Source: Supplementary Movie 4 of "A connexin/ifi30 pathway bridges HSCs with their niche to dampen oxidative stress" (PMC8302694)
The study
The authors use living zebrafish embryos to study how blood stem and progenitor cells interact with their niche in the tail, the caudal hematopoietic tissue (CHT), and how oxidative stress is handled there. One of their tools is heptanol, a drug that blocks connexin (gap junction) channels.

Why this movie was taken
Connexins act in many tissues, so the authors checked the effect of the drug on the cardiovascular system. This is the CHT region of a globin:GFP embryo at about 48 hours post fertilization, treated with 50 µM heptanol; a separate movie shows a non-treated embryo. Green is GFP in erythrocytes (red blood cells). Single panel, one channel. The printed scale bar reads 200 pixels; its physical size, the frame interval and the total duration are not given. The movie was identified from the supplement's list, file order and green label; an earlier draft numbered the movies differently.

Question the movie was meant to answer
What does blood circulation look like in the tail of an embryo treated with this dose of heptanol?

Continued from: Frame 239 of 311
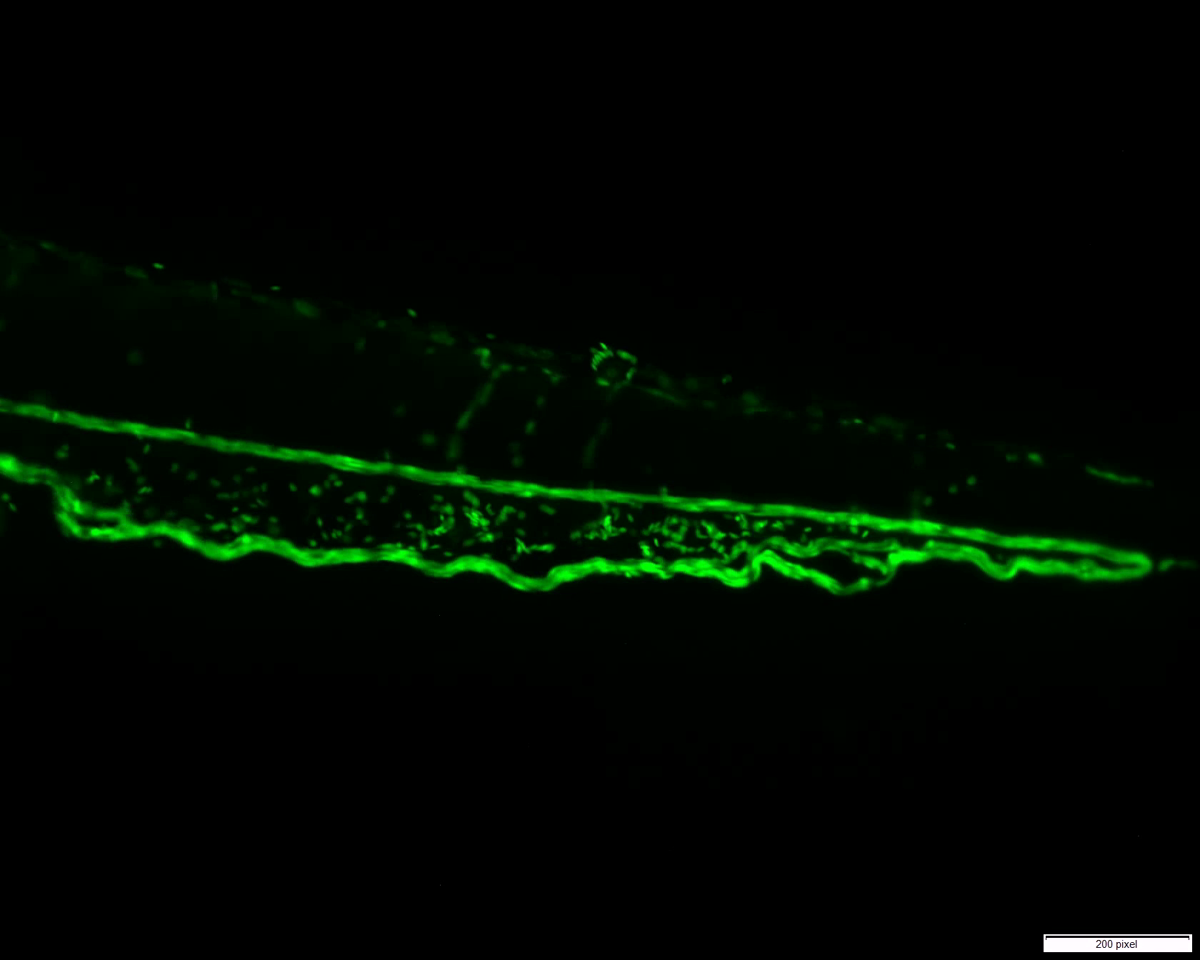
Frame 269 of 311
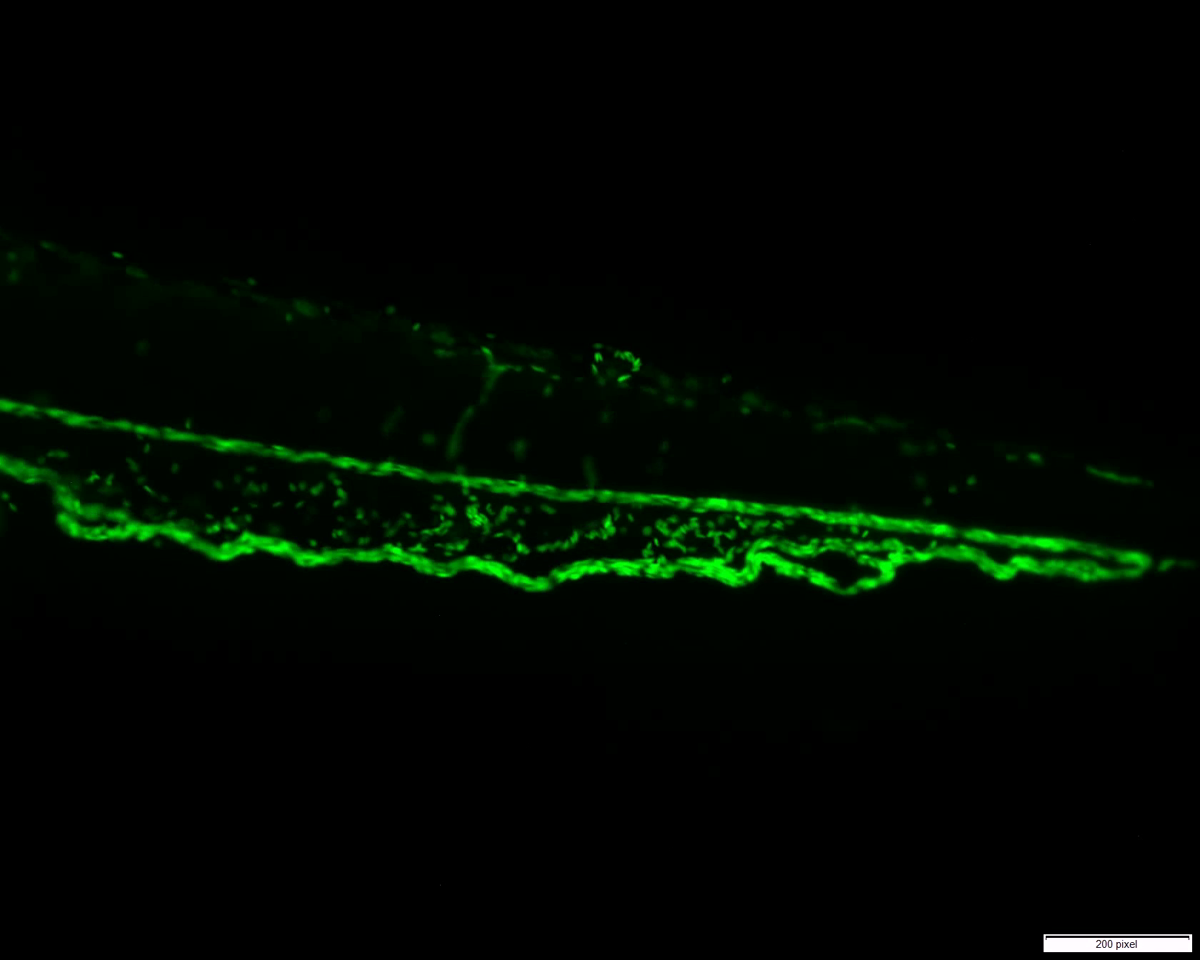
The draining branch beneath the dorsal ring sends another long batch of blood into the niche, and the onward channel that was broken at frame 239 refills. Erythrocytes gather at the ring's base at frame 244, extend as a dense file by 249 and span ring to aorta by 254. The file's end is crossing at 259, and by 264 the branch is nearly empty while cells stand beneath the aorta. A string from there toward the trunk, just above the vein, is nearly continuous from 254 to 269, fed first by earlier cells and then by this batch.

Nearer the tail, cells line the arterial feeder at 244 and it later thins. The third branch still drains slowly: one cell sinks through its middle from 254 to 269, and others stand near the aorta.

Aortic blood is smooth at 248, 254, 259 to 260 and 265, and grainy between, with small gaps at 264 to 269. The surges keep the spacing seen from the start, so the heart is not slowing. Cardiac drive and niche perfusion continue under heptanol.

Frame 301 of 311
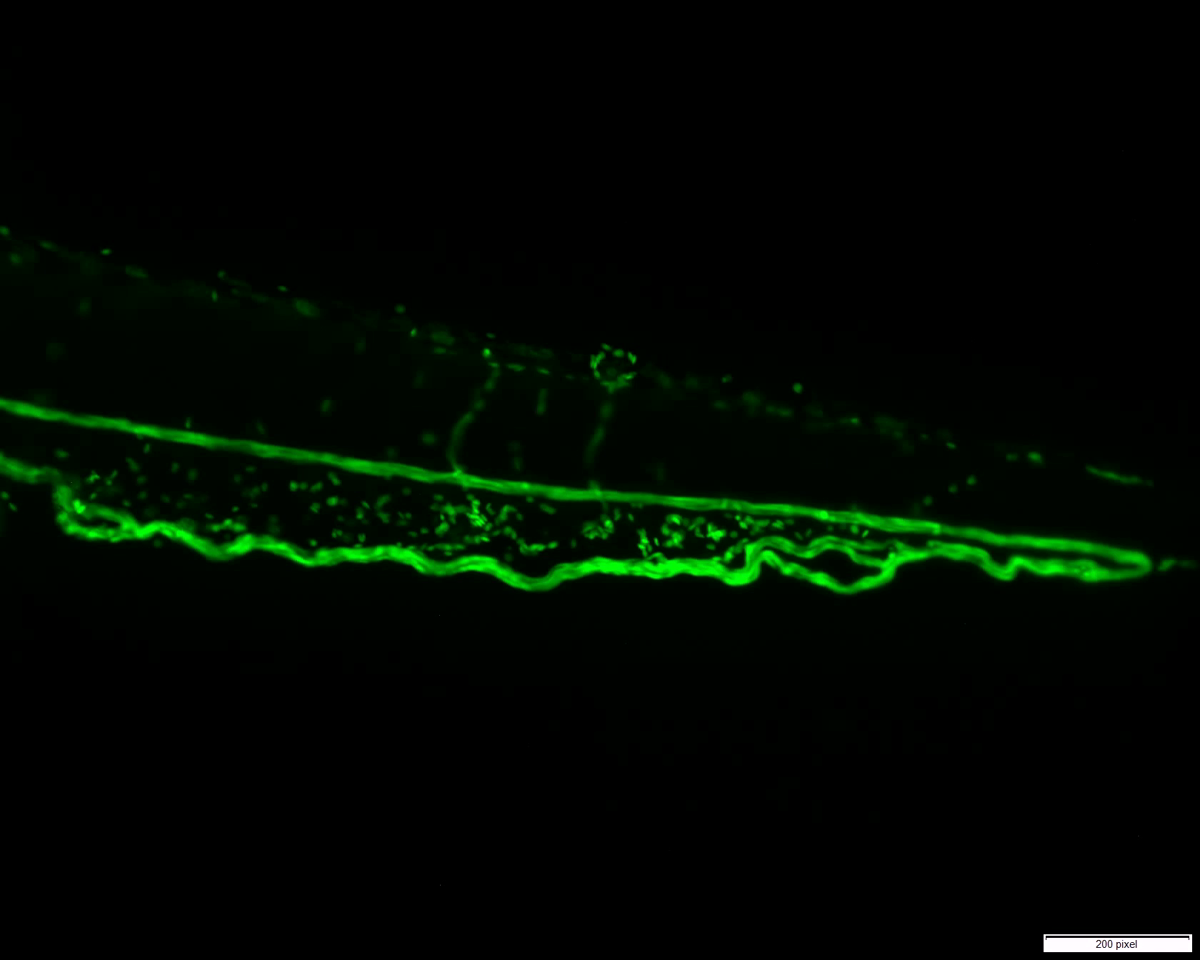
The heart and the dorsal circuit keep working together, sending two more batches of blood toward the niche. Beneath the ring, erythrocytes gather at frame 274, span ring to aorta by 280, and by 285 have sunk to the lower branch, with a short column of cells just under the aorta. A new file starts at 290, lengthens at 296 and nearly reaches the aorta by 301, while the ring refills into an almost complete circle. Nearer the tail, cells line the arterial feeder at 280 to 285 and have largely left by 301.

Onward flow in the plexus reflects this spacing. The even string above the vein breaks up from 280, and the batch that crossed at 285 then runs along the channel as a compact train, entering at 290, about a third of the way at 296 and near the next bend by 301, with sparse stretches before and behind it. In the third branch cells now creep, sinking only slightly from 274 to 301, so its flow is much slower than before.

Aortic and venous blood is grainy with gaps at 290 and fully smooth at 301, while plexus cells stay distinct. Strong surges therefore persist late in the movie, with no sign of progressive failure under heptanol.

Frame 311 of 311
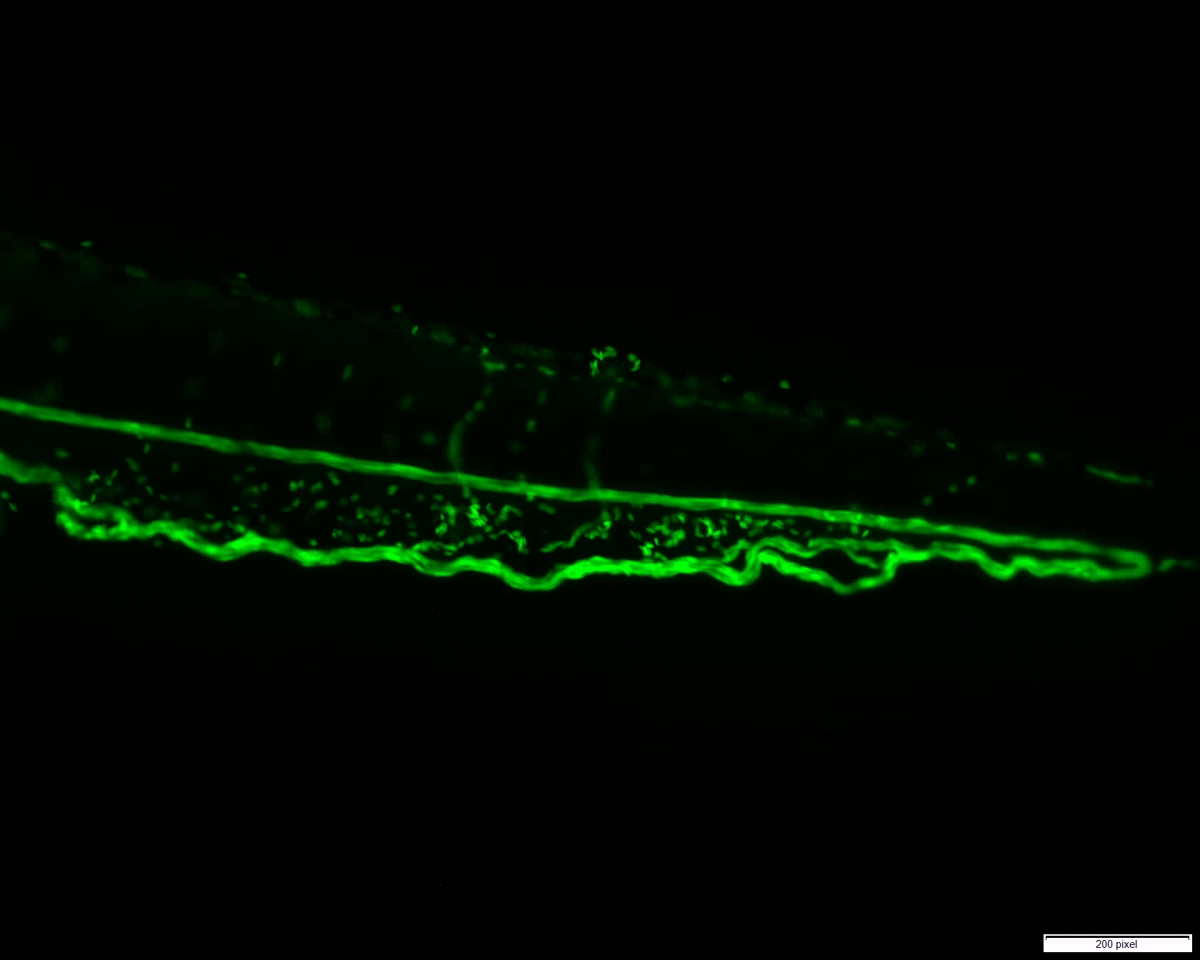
Blood from the draining branch beneath the dorsal ring moves into the onward niche channel in closely spaced views, matching the trains followed earlier. Erythrocytes at the aorta at frame 301 stand as a column beneath it by 306 to 308, and a string grows from there toward the trunk, just above the vein, by 311. This fills the sparse stretch behind the previous train, while the ring loses cells and becomes incomplete. In the third branch, the upper file separates and its leading cell sinks toward the middle, so that drain has picked up again.

Aortic blood is smooth at 301, 306 and 311 and grainy between, most clearly at 309. Surges recur every 5.4 frames or so at the start, middle and end of the movie, so the heart did not slow.

With 50 µM heptanol, this embryo thus keeps a pulsatile main loop, working side branches and an unevenly perfused plexus in which some channels stream while many cells stay put. Subtle effects on flow still require untreated embryos, and the movie does not show how completely connexins were blocked.

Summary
The heart drives erythrocytes tailward in the dorsal aorta, around the tail tip and headward in the vein; a passing gap showed the venous direction at frames 16-21. Each beat makes the main columns surge, about every 5.4 frames at the start, middle and end of the movie, so the rhythm did not slow.

Some aortic blood takes a side route. It climbs intersegmental arteries, runs along the dorsal vessel toward a ring-shaped loop from both sides, and descends beside the aorta (whole route by 39). Cells cover this draining branch in about two heartbeats and enter the venous plexus in batches, clearly at 61-65 and repeatedly to 311. A trunk-side branch drained at 176-200, and a slow third branch also drains. In the bent vessel, rising and slowly sinking cells overlap, probably an artery and a vein of opposite flanks.

Trains of cells can be followed from the main draining branch into one channel above the vein (61-77, 285-301). That channel keeps streaming; its sparse spells (around 120, 239) follow gaps in the cell supply. Elsewhere many plexus cells stay in place throughout.

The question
With 50 µM heptanol, tail circulation is brisk and pulsatile in the aorta and vein, reaches intersegmental and dorsal vessels, and is slow and patchy in much of the plexus. For this embryo the movie answers that clearly.

The companion movies help. The untreated embryo also has pulsing main vessels and perfused side branches. At 1 mM, in what looks like the same tail, aortic cells creep without surges and the side branches carry no visible flow, so the signs used here would have revealed a strong block. Gross arrest, blood loss and progressive decline are therefore excluded at 50 µM. Modest effects are not: fewer plexus cells were stationary in the untreated embryo, but with one embryo each and different views this could be individual variation. Beat rates cannot be compared without frame intervals, and nothing here shows how far connexins were blocked.

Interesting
1. One draining branch feeds a particular plexus channel, and gaps in its cell supply pass down that channel. Such routes might carry circulating stem cells to preferred lodging sites. The supply is well supported; stem-cell delivery is a guess. Test: label vessels and stem cells, photoconvert erythrocytes in one branch, then laser-occlude it and map lodging.

2. Most plexus cells that were stationary at the start still have a cell in the same place at the end, while a neighbouring channel streams. Low local flow could favour cell-niche contact, but some cells may be stuck or outside vessels, and heptanol might add to the number. Test: fast confocal imaging with a vessel label and plasma tracer in several treated and untreated siblings.

3. The dorsal ring is a perfused loop: cells enter on its trunk side, take a short or a long way round and leave ventrally. Similar dorsal loops in the untreated embryo argue against a drug effect. A file in the far dorsal tail instead stays put, perhaps in a blind segment. Test: angiography and later imaging.

